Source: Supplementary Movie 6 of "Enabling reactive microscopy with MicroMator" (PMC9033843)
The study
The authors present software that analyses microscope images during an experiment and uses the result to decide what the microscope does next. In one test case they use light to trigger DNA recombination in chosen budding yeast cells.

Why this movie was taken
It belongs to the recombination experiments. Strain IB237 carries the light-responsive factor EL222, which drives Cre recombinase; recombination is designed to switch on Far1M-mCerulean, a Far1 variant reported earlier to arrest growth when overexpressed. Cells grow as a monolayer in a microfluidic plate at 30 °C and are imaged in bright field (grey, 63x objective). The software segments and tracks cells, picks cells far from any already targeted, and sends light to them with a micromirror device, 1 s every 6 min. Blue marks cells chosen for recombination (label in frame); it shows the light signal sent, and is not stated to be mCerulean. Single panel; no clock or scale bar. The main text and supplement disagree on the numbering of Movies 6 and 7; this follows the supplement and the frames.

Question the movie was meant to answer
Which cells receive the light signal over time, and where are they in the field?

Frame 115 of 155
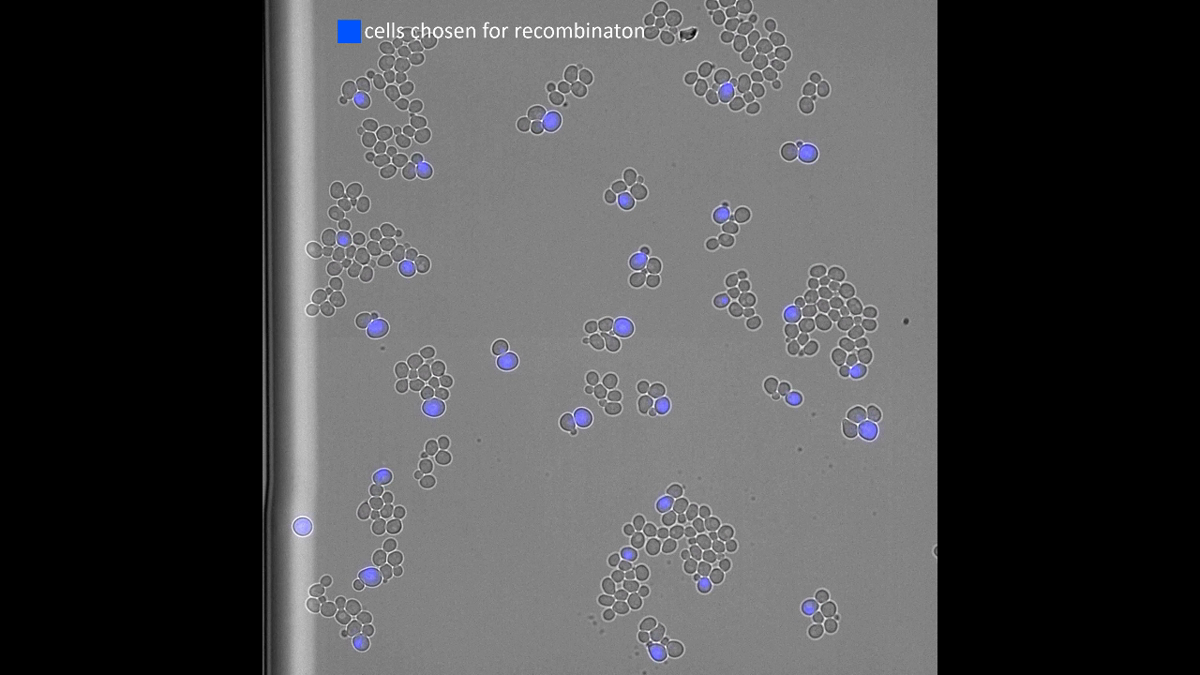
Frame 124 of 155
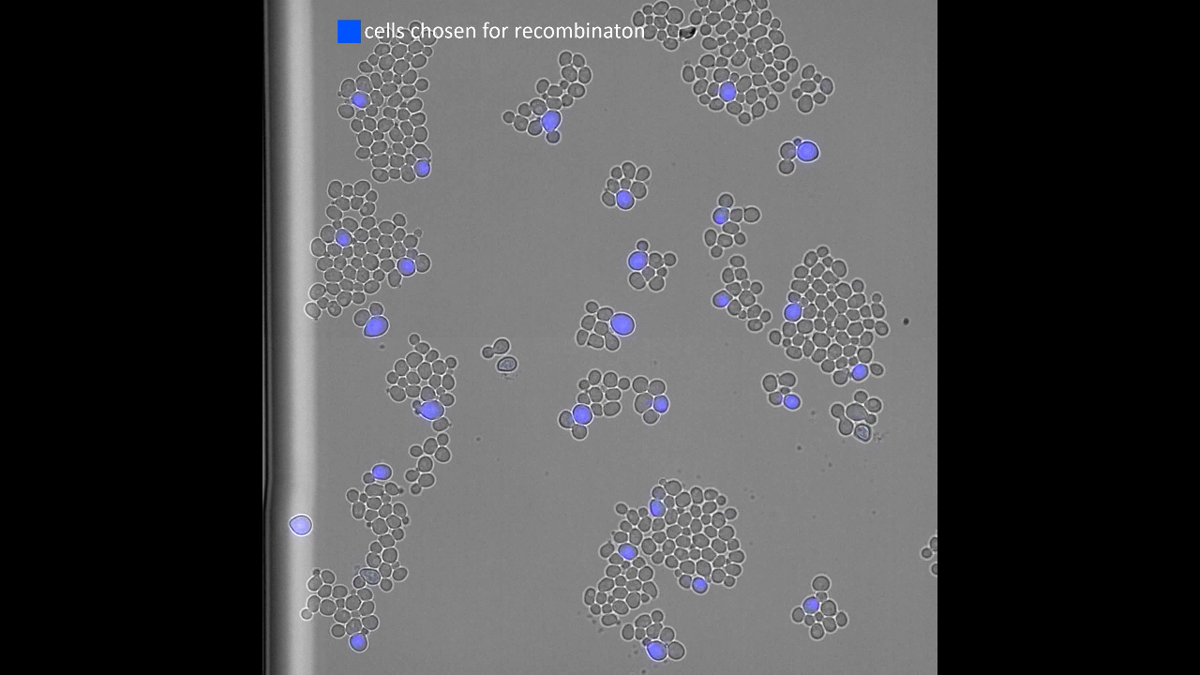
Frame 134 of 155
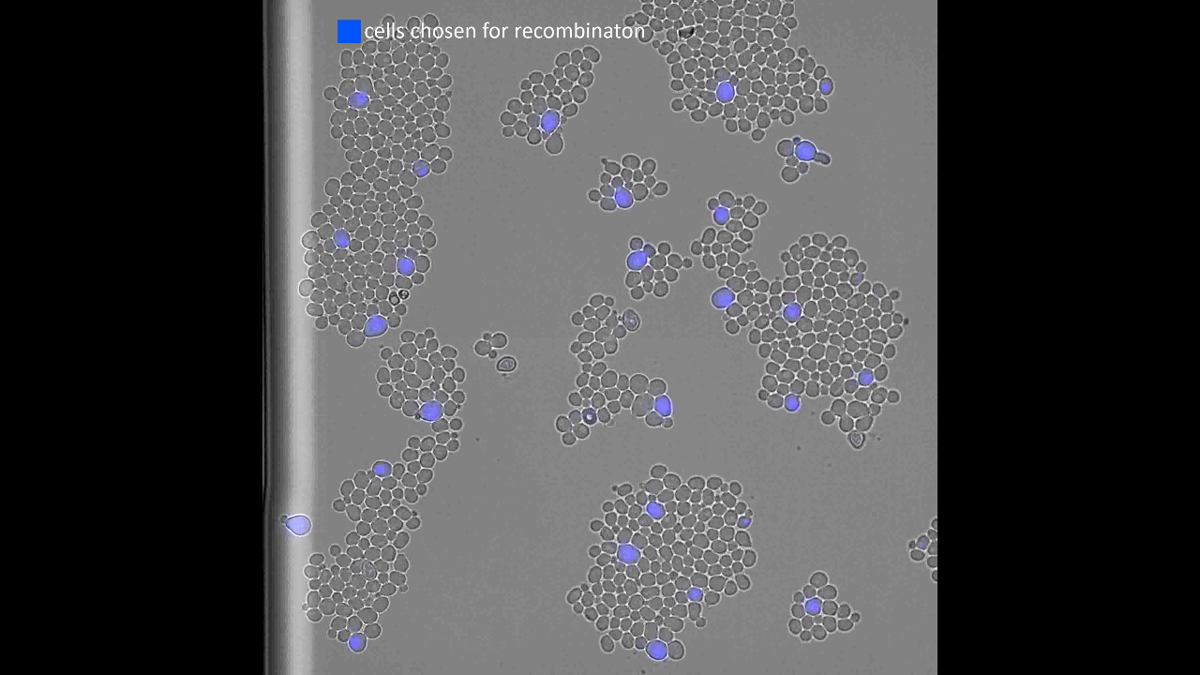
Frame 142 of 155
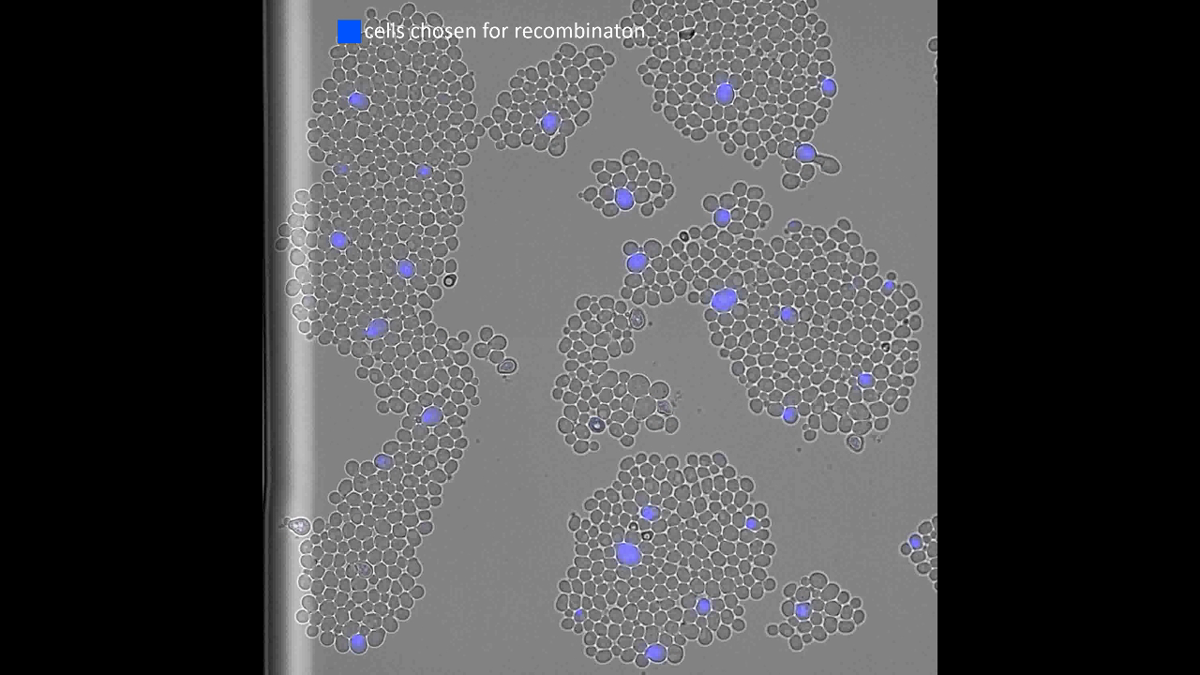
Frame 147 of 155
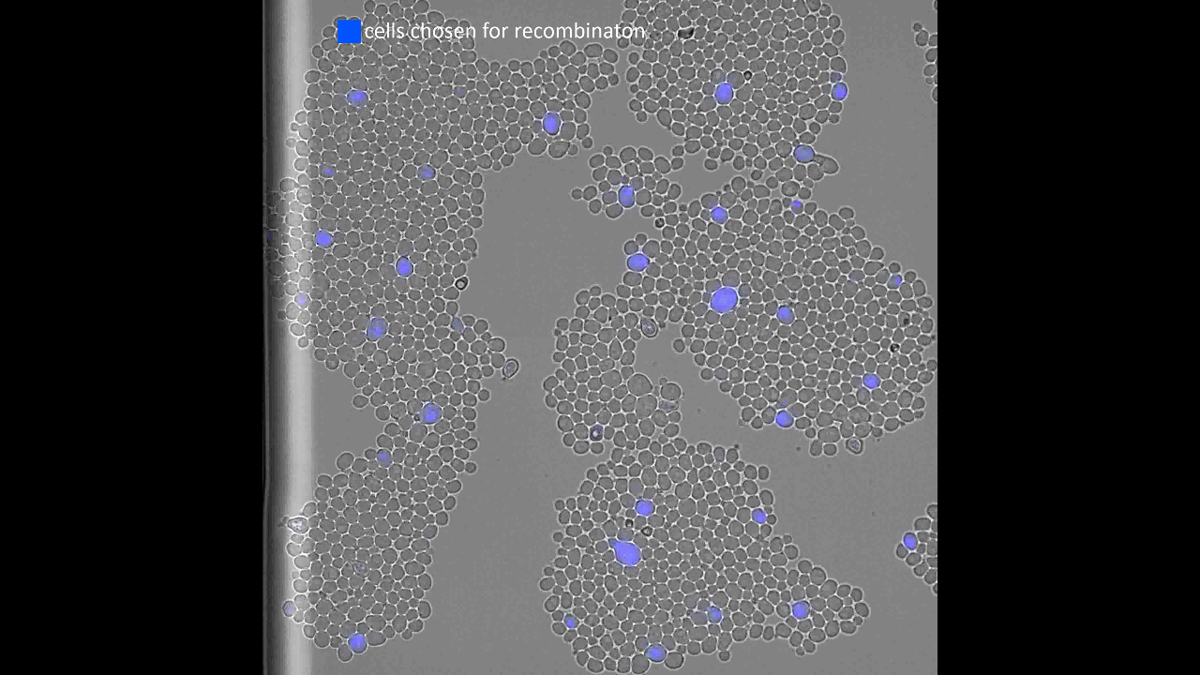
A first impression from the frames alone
A patch of unmarked neighbours swells to target-like size and stays large in the final sheet. The frames show two or more unmarked cells next to this target enlarging from about 112 to 124, then remaining clearly larger than surrounding cells through 155, without the plain mark. One had a faint tint on its target-facing side early on. This is the intended swelling phenotype outside the marked set. It could be off-target recombination from scattered light, or recombined DNA inherited through the bud neck. If the overlay were simply Far1M-mCerulean, these swollen cells should be bright, so the mark and the phenotype come apart here. It matters for whether selection is truly single-cell.

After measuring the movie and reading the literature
Relatives of a light-targeted yeast cell also swell
Unlit cells beside a light-targeted yeast cell swell, and the paper's own figure of the same clump marks two of the three as having undergone the DNA switch; they belong to the target's family, but whether they inherited the switch or caught stray light is not settled.

What cannot be tested comes first: the movie has no raw mCerulean, no dose map and no cassette-free control, so the route by which unlit cells recombine is not decided here.

The swelling is seen, in three unmarked cells of one clump. D2 grows from 154 px at frame 109 to 428 px at 155, G1 from 136 px at 116 to 397 px, and D1 moderately to about 326 px at 148, while the median unmarked cell stays at 141-155 px. It precedes the target's collapse at 138.

They are family. D1 is the target's bud at 48-51, D2 appears beside it at 64-66, and G1 buds from D1 at 110. The source paper supplies the main answer: Fig. 4d is this field, and it colours D1 and D2 "nontargeted + recombined". G1 is only a dim bud there, so its recombination is inferred. The figure also labels a recombined non-targeted daughter.

The first reader's argument that the swollen cells should be bright if the mark were mCerulean does not follow. The mark begins as a late spot, as expected of fluorescence recorded while only targeted cells are lit (Fig. 4b). This too is inferred.

Inherited or stray? For inheritance, D2 arose after light began, and a touching partner that predates the mark elsewhere (N1) is dark while a cell born later in that clump is red. Against it, 11 of 12 red cells touch a target, against 6 of 22 dark entries, and in two clumps the red cell is the larger, pre-existing partner of the lit one. D2 also has a faint target-facing tint until the target dies, which may be video colour. Kinship and contact are confounded; I put inheritance at about 60% for this clump and stray light, alone or in addition, at about 35%.

Size is not a reliable marker of recombination. Marked cells are larger as a group (median 213 vs 179 px at 136, p=0.005; p=0.020 without D1 and D2), but at 136 only 2 of 12 marked and also 2 of 22 dark entries exceed 240 px. Large objects were also more frequent far from targets at 155 (5.3% vs 1.7%), partly through merges.

So the observation holds, and recombination outside the marked set is already in the source figure. What remains unplotted is only how large these relatives later become, in too few cells to claim more.

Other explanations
1. Stray or misplaced light on touching cells (about 35%, alone or in addition). For: 11 of 12 red cells touch a target against 6 of 22 dark entries, 5 distinct objects; R3 and R4 are apparent mothers of lit cells; D2 has a target-facing tint; authors concede residual light. Against: N1, A1, A2 and A3 touch targets and are dark; no field-wide size gradient (median within 20 px vs beyond 60 px: 156 vs 148 at 124, 163 vs 157 at 137, 152 vs 144 at 155), although all three differences lean the stray-light way. Kinship and contact are confounded. R3 and R4 could also have shared Cre before the pair separated.
2. Spontaneous recombination (under 5% for D1 and D2). Against: 0.15% after 72 h dark in a similar strain.
3. Large unmarked cells are common (about 5%). At 155, 5.3% of unmarked objects beyond 60 px exceed 280 px, against 1.7% within 20 px: this goes against my reading on its face, but merges and past targets inflate it and I did not separate them.
4. Effect of T's collapse: rejected, D2 is 370 px at 136, before 138.
5. Focus or segmentation artefact: rejected, outlines visible by eye.

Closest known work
PMC9033843 (opened), nearest: same clump, D1 and D2 already marked recombined though not targeted; slow division of recombined lineages. Left as new: only the later size course of these few cells and its spread.
PMC8492667, Aditya 2021 (opened in passages): related EL222-Cre/ATAF1/FAR1-variant strain with feedback, no divisions for 15 h after differentiation; also patterned light with some recombination outside the pattern, which the authors ascribe to earlier differentiation. Enlargement of relatives not mentioned in passages read.
PMC6386581 (opened in passages): consequences of excessive growth in yeast; no light targeting or inheritance there.
PMC13721752 (abstract only): optogenetic G1 control, no recombination.

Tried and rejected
My earlier statement that D2 and G1 are in the top 1% throughout was wrong: true only at 155. My earlier 75% for inheritance was lowered after the kinship check, which found R3 and R4. Distance analysis gave no clear gradient, and the far group had more large objects at 155. Largest-object list not used as a count because of merges. D1 size after about 150 dropped (track drift). G1's seed in the figure mapping missed by 12 px, so it was tracked from 116. R3 at 145 (424) and several other tracks jump. Tests that cannot be run: raw mCerulean, stray-light dose map, cells without the cassette.

